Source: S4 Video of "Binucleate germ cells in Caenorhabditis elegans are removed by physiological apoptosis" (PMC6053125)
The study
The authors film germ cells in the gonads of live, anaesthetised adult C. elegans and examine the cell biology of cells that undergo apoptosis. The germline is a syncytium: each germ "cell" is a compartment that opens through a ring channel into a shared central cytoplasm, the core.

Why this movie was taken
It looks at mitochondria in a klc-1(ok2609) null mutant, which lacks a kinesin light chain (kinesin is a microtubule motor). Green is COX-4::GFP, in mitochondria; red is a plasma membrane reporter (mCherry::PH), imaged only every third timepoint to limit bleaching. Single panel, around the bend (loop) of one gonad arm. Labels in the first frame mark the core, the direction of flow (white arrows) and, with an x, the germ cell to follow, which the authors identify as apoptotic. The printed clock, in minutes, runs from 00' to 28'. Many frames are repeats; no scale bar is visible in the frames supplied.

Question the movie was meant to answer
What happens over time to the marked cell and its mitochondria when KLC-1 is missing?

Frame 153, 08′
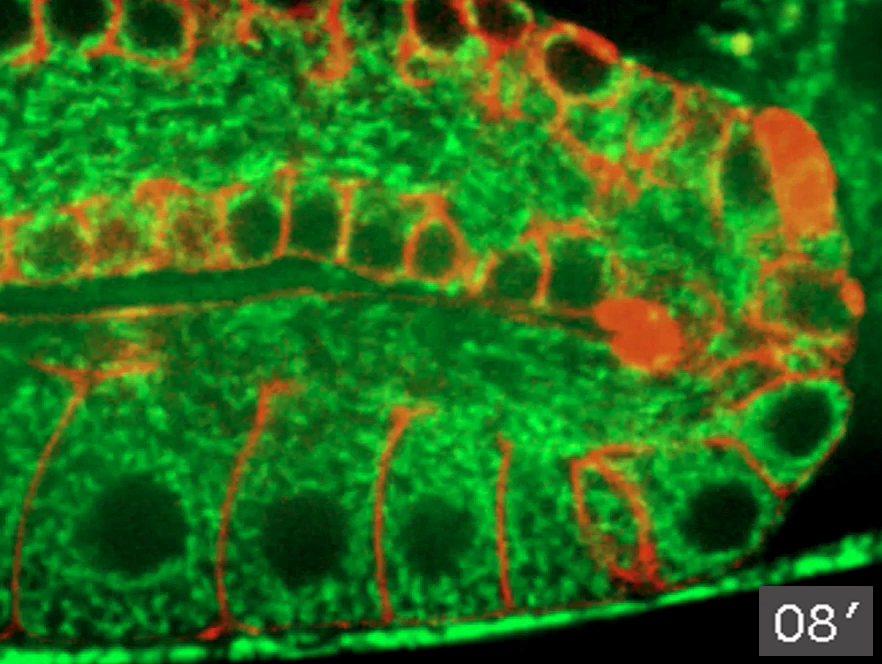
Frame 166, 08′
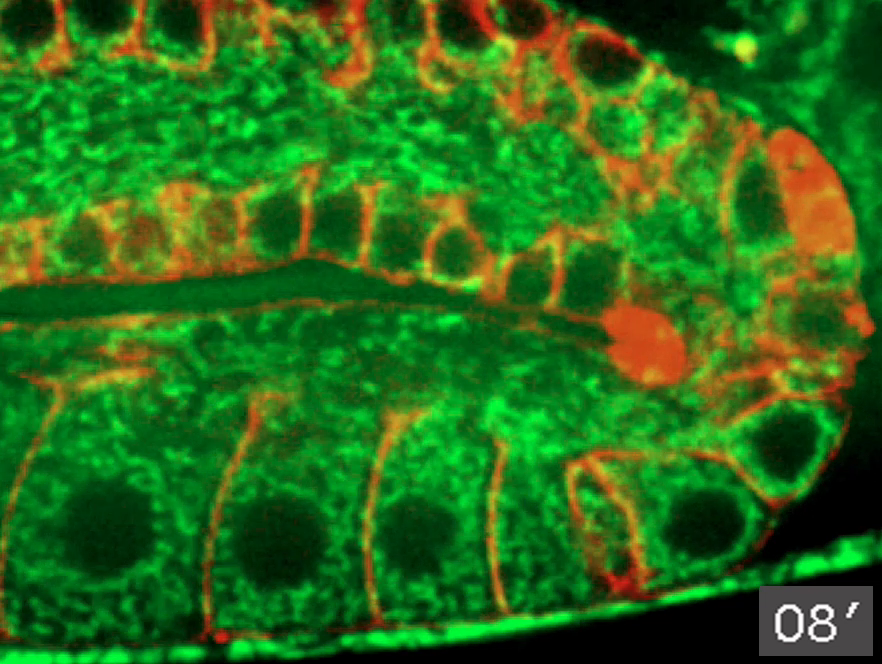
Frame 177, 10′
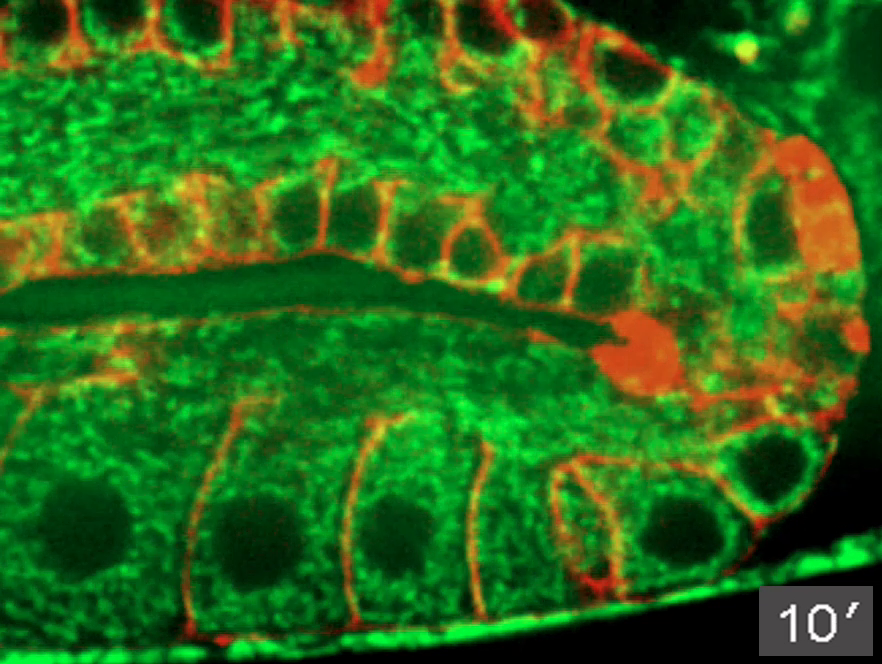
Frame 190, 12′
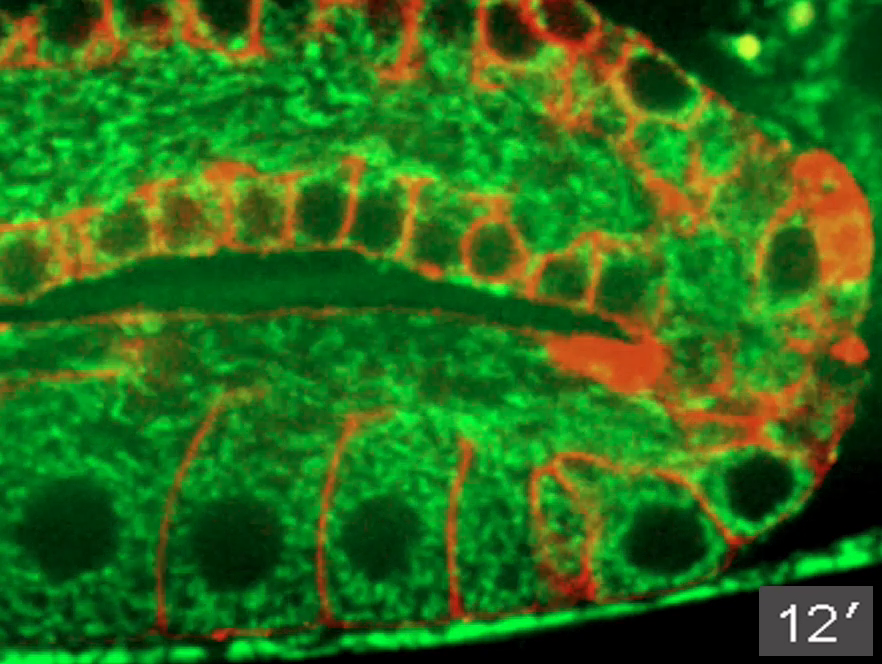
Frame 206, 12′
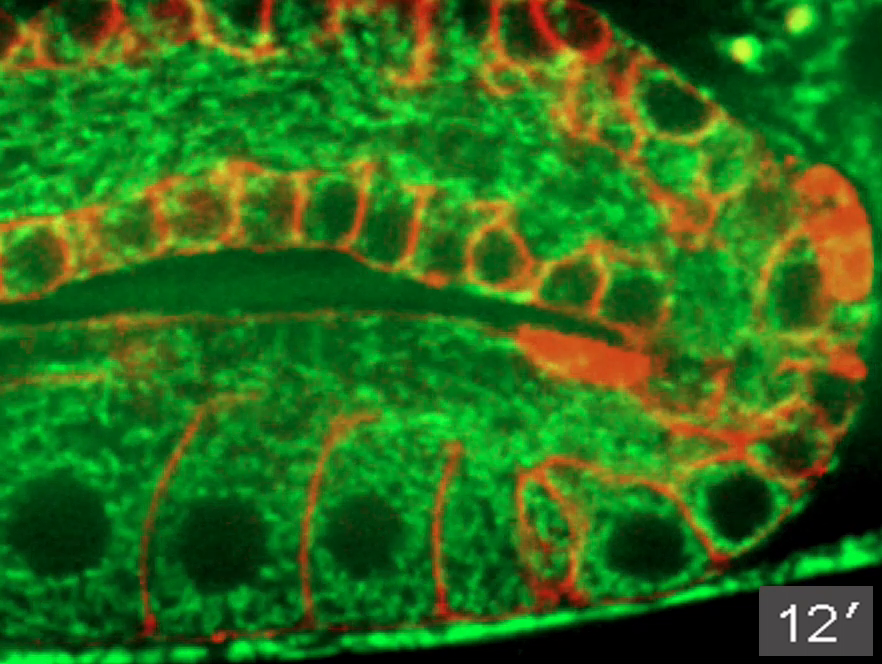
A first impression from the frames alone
Ring channel appears to close before the mitochondria have left, within about five minutes. Seen: the gap between the core-side walls keeps its width until about 8', narrows at 10', is less than half as wide at 12' and is undetectable by about 14', with a dense mitochondrial rim still present. It does not reopen while the tissue keeps moving. Known from the summary's comparison: wild-type dying cells are largely emptied while still open. Inference: closure seems to run on a timer that does not wait for mitochondrial exit, so there may be no checkpoint coupling emptying to constriction. Tilt of a single section remains the main alternative.

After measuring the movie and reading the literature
Dying cell seals with mitochondria still inside
In one dying germ cell of a worm lacking a kinesin light chain, the opening to the shared cytoplasm disappears from the filmed section by 12-14 minutes while a rim of mitochondria remains inside, as the authors already report; an adjacent healthy-looking cell's opening vanishes too, so the timing is unsafe.

Germ cells of the worm gonad share one cytoplasm through ring channels. A dying cell normally sends out its mitochondria, shrinks and seals. This movie follows one dying cell without the kinesin light chain KLC-1.

What could not be tested comes first. A single section cannot prove that a ring is shut in three dimensions, and there is no second klc-1 movie or matched wild-type timing. A 'timer' or a missing checkpoint is therefore untested.

What is seen, in 1 of 1 marked cell, fits the first reader's description. The widest open route from nucleus to core was 12-20 px until 8', about 5 px at 10', 2-3 px at early 12' and zero from late 12'. It stayed shut to 28'. The mitochondrial rim kept nearly the same brightness, but total in-section green outside the nucleus fell by about 40% between 6' and 14' as the cell shrank. So the cell sealed in section while still holding many mitochondria, but not all of them.

The timing is weak. The adjacent large oogonium, healthy-looking, lost its mouth in the same section slightly earlier, and its barrier partly weakened later. I then measured two older oogonia further from the bend: both stayed open at every frame tested. The whole field did not tip out of the channel plane, but local rotation at the bend, or real constriction of the neighbour, remains possible. In favour of real closure of the marked cell, its nuclear profile was steady, it never reopened, and the authors score it closed by 18'.

Wild type differs. In S3 the one cell I measured had no bright mitochondria while its barrier was low, and the barrier then rose; the separation from other cells was not clean at every frame, and the cell's emptying came before my first frame. By electron microscopy, four wild-type cells with open channels had lost all or most mitochondria (S3 Fig).

The source paper states the finding outright: most mitochondria 'remained in the klc-1 apoptotic cells when the ring channels closed', citing this movie, with mitochondria in 26/26 fixed klc-1(RNAi) apoptotic cells. That emptying need not be complete before closure follows from this. That closure ignores mitochondria, or runs on time, does not. The nearest published intervals are single cells: about 12' after shrinkage starts in ced-1 (Fig 3A), and still open at least 4' after shrinkage is complete in wild type (Fig 2D).

The result is real as seen, already reported, and adds little beyond a caution about timing from one section.

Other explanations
1. Local tilt or tissue rotation at the bend causes or speeds the disappearance at 8-12'. For: adjacent oogonium does the same 0-2' earlier and partly weakens later; new cells enter the section as tissue slides round. Against: 2 of 2 older oogonia measured stay open, though their mouths are wider and further from the bend; marked nucleus keeps a steady profile; marked cell stays shut to 28'. About 40% that tilt distorts the timing; about 12% that the cell is not closed at all by the end.
2. The adjacent oogonium is also constricting, so both events are real. For: its in-section area falls from about 17,700 to 14,700 px, and older oogonia do not do this. Against: large nucleus and abundant mitochondria to 28'; barrier weakens at 20-24'. About 25%; my data cannot separate this from local tilt.
3. Closure senses mitochondria but is only delayed, or partial loss satisfies it. For: about 40% in-section loss; no matched timings. Against: a ced-1 cell closes about 12' after shrinkage starts (Fig 3A), a similar interval, but that is one cell. About 15%.
4. Bleaching or display change. Against: mean red is 42-48 throughout and the change is local to the mouth. Under 5%.

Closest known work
PMC6053125 (source; opened) is the nearest: same cell, same conclusion. Left as new: only a two-minute-scale gap curve for one cell, plus the caution from its neighbour.
PMC11376560 (opened): wild-type dying germ cells shrink and lose mitochondria simultaneously; actomyosin rings close fully 30-45 min before corpse formation. No klc-1 test in the passages read.
PMC8548275 (opened by keyword): drawing cytoplasm out of a cell leads to bridge closure and rounding. No mitochondrial test in the passages read.
PMC6056237 (abstract only, not opened): CYK-4 in oocyte cellularization.

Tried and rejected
Adjacent oogonium as a stable control: it closed in section too.
Older oogonia as tilt controls: 2 of 2 stayed open; the automatic third pick landed on a wall at frames 229 and 277 and was dropped; sampling points were clamped to the search edge but lie inside the cells.
S3 barrier as a positive control: cell 1 rises from 61 to 97-117, but the separation is not clean: cell 4 reads 83 at the first frame, and cell 4 is itself one of the authors' numbered cells, not a healthy control; the unnumbered large neighbour stays at 51-74. Bright green near cell 1 goes 0, 143, 174, 28, 158, 258 px, probably signal from adjoining cells, which I could not exclude.
Red registration was erratic and not used. S2 does not show ring channels. A literature search for klc-1 with ring closure gave nothing relevant.

